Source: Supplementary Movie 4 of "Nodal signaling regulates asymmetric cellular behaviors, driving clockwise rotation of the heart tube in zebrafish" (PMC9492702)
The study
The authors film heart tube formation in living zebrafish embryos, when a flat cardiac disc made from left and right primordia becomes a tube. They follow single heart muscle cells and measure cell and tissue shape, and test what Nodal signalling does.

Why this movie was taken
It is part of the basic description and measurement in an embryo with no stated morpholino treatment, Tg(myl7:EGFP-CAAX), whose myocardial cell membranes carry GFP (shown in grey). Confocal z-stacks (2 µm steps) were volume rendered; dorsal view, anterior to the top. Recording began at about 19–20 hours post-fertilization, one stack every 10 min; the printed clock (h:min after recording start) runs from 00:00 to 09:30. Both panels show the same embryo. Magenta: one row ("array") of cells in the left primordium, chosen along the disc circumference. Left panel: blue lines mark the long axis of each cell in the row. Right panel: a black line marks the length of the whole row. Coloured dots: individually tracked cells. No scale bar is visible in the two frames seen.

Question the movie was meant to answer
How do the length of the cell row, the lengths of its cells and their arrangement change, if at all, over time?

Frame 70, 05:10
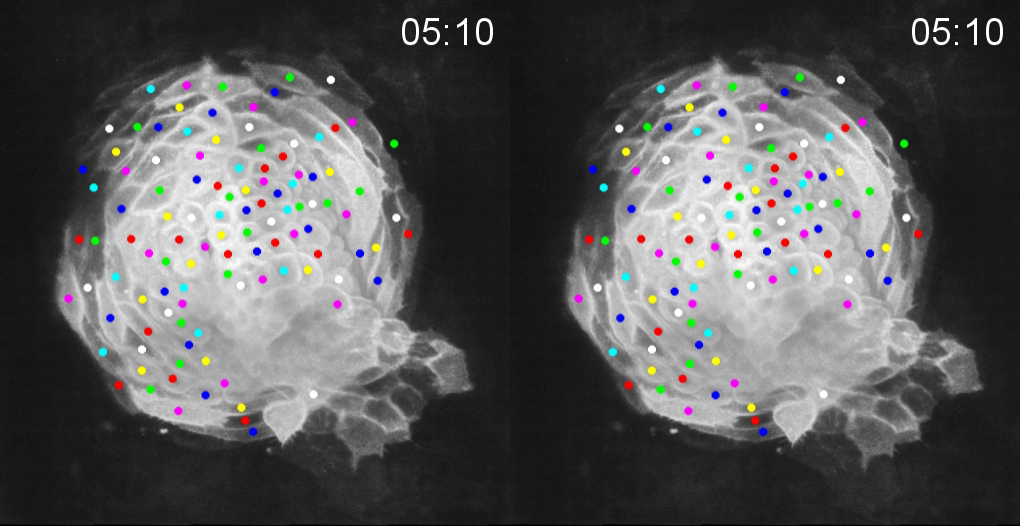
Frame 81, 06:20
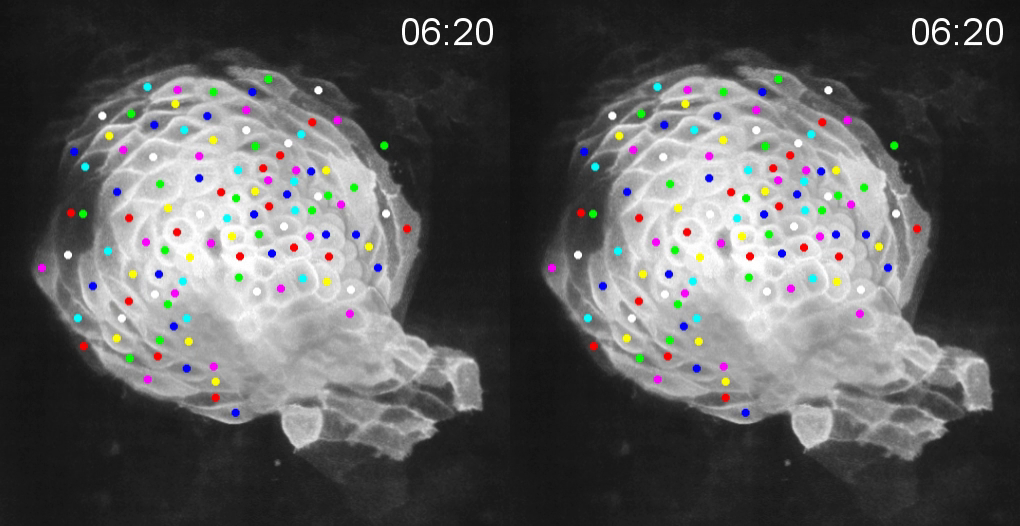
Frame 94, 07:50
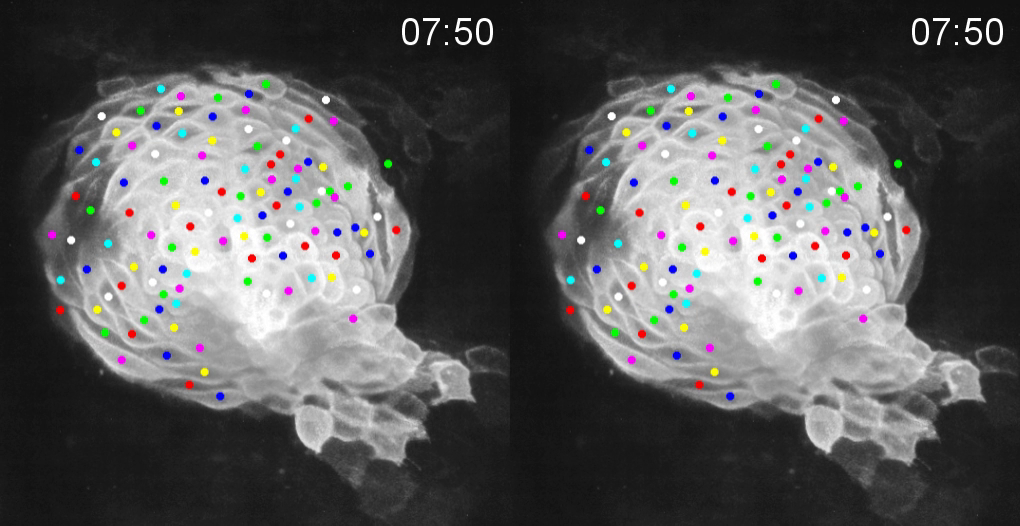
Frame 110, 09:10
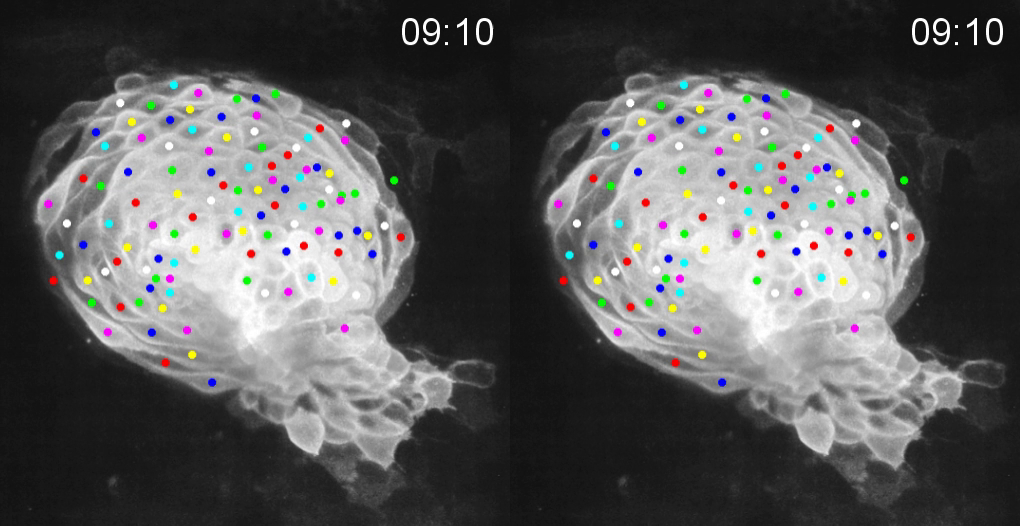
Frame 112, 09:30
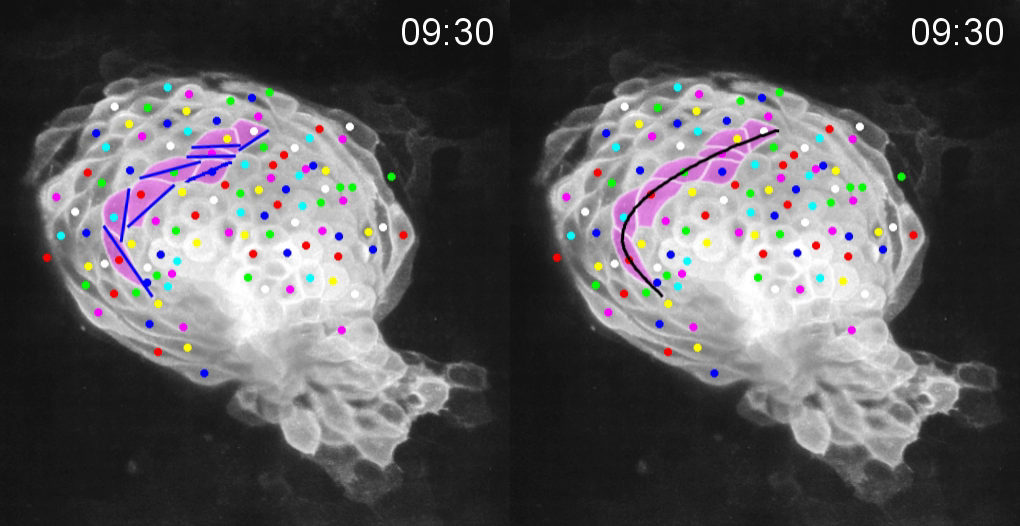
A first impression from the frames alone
The row packs in two ways: parallel stacking anteriorly and a zigzag at the left bend. Seen: at 00:00 the long axes follow one smooth arc. From about 05:00, and clearly at 06:00-09:30, anterior cells lie as nearly parallel overlapping bars, while cells at the left bend meet at sharp angles in a V. Inference: besides slippage and shorter cells, rotation of long axes away from the row direction helps to shorten the row. The ratio of summed cell length to row length cannot separate this from slippage, so the notes may give slippage too much credit. The bend may also mark local buckling or curving of the wall.

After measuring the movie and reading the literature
Cells stack and fan out along a bend
In one row of eight zebrafish heart muscle cells seen from above, front cells come to lie side by side while cells at the bend meet at angles, yet turning of the cells explains only about 2% of the row's final shortening and about 5-6% at most.

As the flat heart disc becomes a tube, a row of left-side muscle cells shortens by half. The first reader saw a parallel stack anteriorly and a zigzag at the left bend, and proposed that cells turning away from the row shorten it and are miscounted as slippage. Three tests this needs could not be run: 3D angles (no z data), a second row or embryo with drawn axes, and a separate split for each region.

I refitted 8 of 8 drawn axes and the row line at all 11 annotated times. The contrast is there. From 5 h, neighbouring axes lie within 15 degrees in 16 of 24 anterior pair-times but 0 of 18 at the bend. The starting arc is less smooth than described.

How much of the V is simply the row curving? For cells 7/8, all of it: at 6 of 6 late times they turn less than the row. For 5/6 and 6/7, not all: at 6 of 6 times they turn more, by 10-20 degrees on average. Cell 7 itself tilts from 5 to over 20 degrees off the row.

Even so, turning hardly shortens the row in this view. At 9.5 h shortening is 0.405 of initial summed cell length: 0.309 from shorter cells, 0.008 from rotation, 0.087 left for overlap. Rotation peaks at 6 h at 0.013-0.018, about 4-6% of shortening by then. An injected 30 degree tilt was readily detected, so the small value is meaningful.

One bend pair, 6/7, visibly slides from end-to-end to side-by-side, with overlap rising from 7 to 45 pixels, much like anterior pair 2/3. This suggests, as inference (0.6), the same sliding at front and bend, fanned out by curvature. Against a complete account: the excess in 2 of 3 bend pairs, little sliding in the other two, and a reference line that the authors drew through these same cells. Wedge-shaped cells, projection and bar placement are untested causes.

The paper covers the main point. Fig. 3d shows this row piling up. Fig. 4d-e measures overlap directly, including at the bend, and finds that overlap plus cell shortening closely match row shortening, so the feared miscounting from a ratio does not apply. Its statement that axes stay nearly circumferential fits my weighted cosines of 0.96-0.99, despite cell 7. The nearest outside paper opened, PMC5986786, measures cell angle to the tangent in the later ventricle. What remains is a small regional angle difference in one row of one embryo, seen in 2D.

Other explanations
1. Turning of long axes substantially shortens the row (first reader). FOR: 5/6 and 6/7 excess at 6 of 6 times; cell 7 tilt; weighted cosine 0.985 to 0.967. AGAINST: only 0.008 of initial length at 9.5 h, 0.018 at most. 0.05 in 2D.
2. Projection of a tilted, curved wall makes or exaggerates the V. FOR: disc becomes cone; authors measure in 2D and warn about oblique planes. AGAINST: nothing measured, since z is absent. Not excluded; 0.3 as a contributor. It could also alter the split.
3. Region-specific packing at the bend. FOR: 10-20 deg excess in 2 of 3 bend pairs. AGAINST: 7/8 shows the opposite; one row. 0.2.
4. Buckling. FOR: turning concentrates at the shoulder (22-29 deg per 1/13 of row length). AGAINST: no fold seen in the membrane frames. 0.05.
5. Drawing convention: bars run tip to tip, sometimes along a cell edge. Bend-cell ellipses that segmented cleanly mostly lie within about 11 deg of the bars; many anterior cells merged and could not be checked. 0.05 as the whole cause, though an error of this size is close to the V excess.

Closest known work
PMC9492702 (source, opened): nearest. Same row, bars, piling-up, overlap and circumferential axes. Left over: the angle-to-row values by region and the small rotation term, for one row.
PMC5986786 (opened, passages): zebrafish ventricle at later stages; cardiomyocyte angle to the local ventricular tangent differs by region, and neighbours exchange. Same kind of measurement; differs in stage and process.
PMC10560569 (opened, word search for orientation, angle, intercalation and rearrangement, no match): nothing on this point.
PMC5997448 (not opened, abstract only): cell sliding in Drosophila hindgut, an analogue.
PMC11658770 (not opened, abstract only): decomposition of convergent extension in Drosophila, a method analogue.

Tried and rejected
Greedy bar extraction merged touching bars, so bars were seeded by eye and refined. The 0 h row line failed in a check and was refitted in a check. Watershed of tinted cells found 5-7 regions instead of 8 and merged cells, so ellipse axes were not used in the split. Movies 5 and 2 were rejected as replicates. The overlap term is a remainder: pairwise overlap rises from 0.163 to about 0.33 by 2-5 h and ends at 0.272 (+0.109), not identical to the remainder (0.087 at 9.5 h) but with the same early-rise trend. My first draft called the V 'mostly inherited from curvature'; the pair counts (1 of 3) do not support that and it is withdrawn.

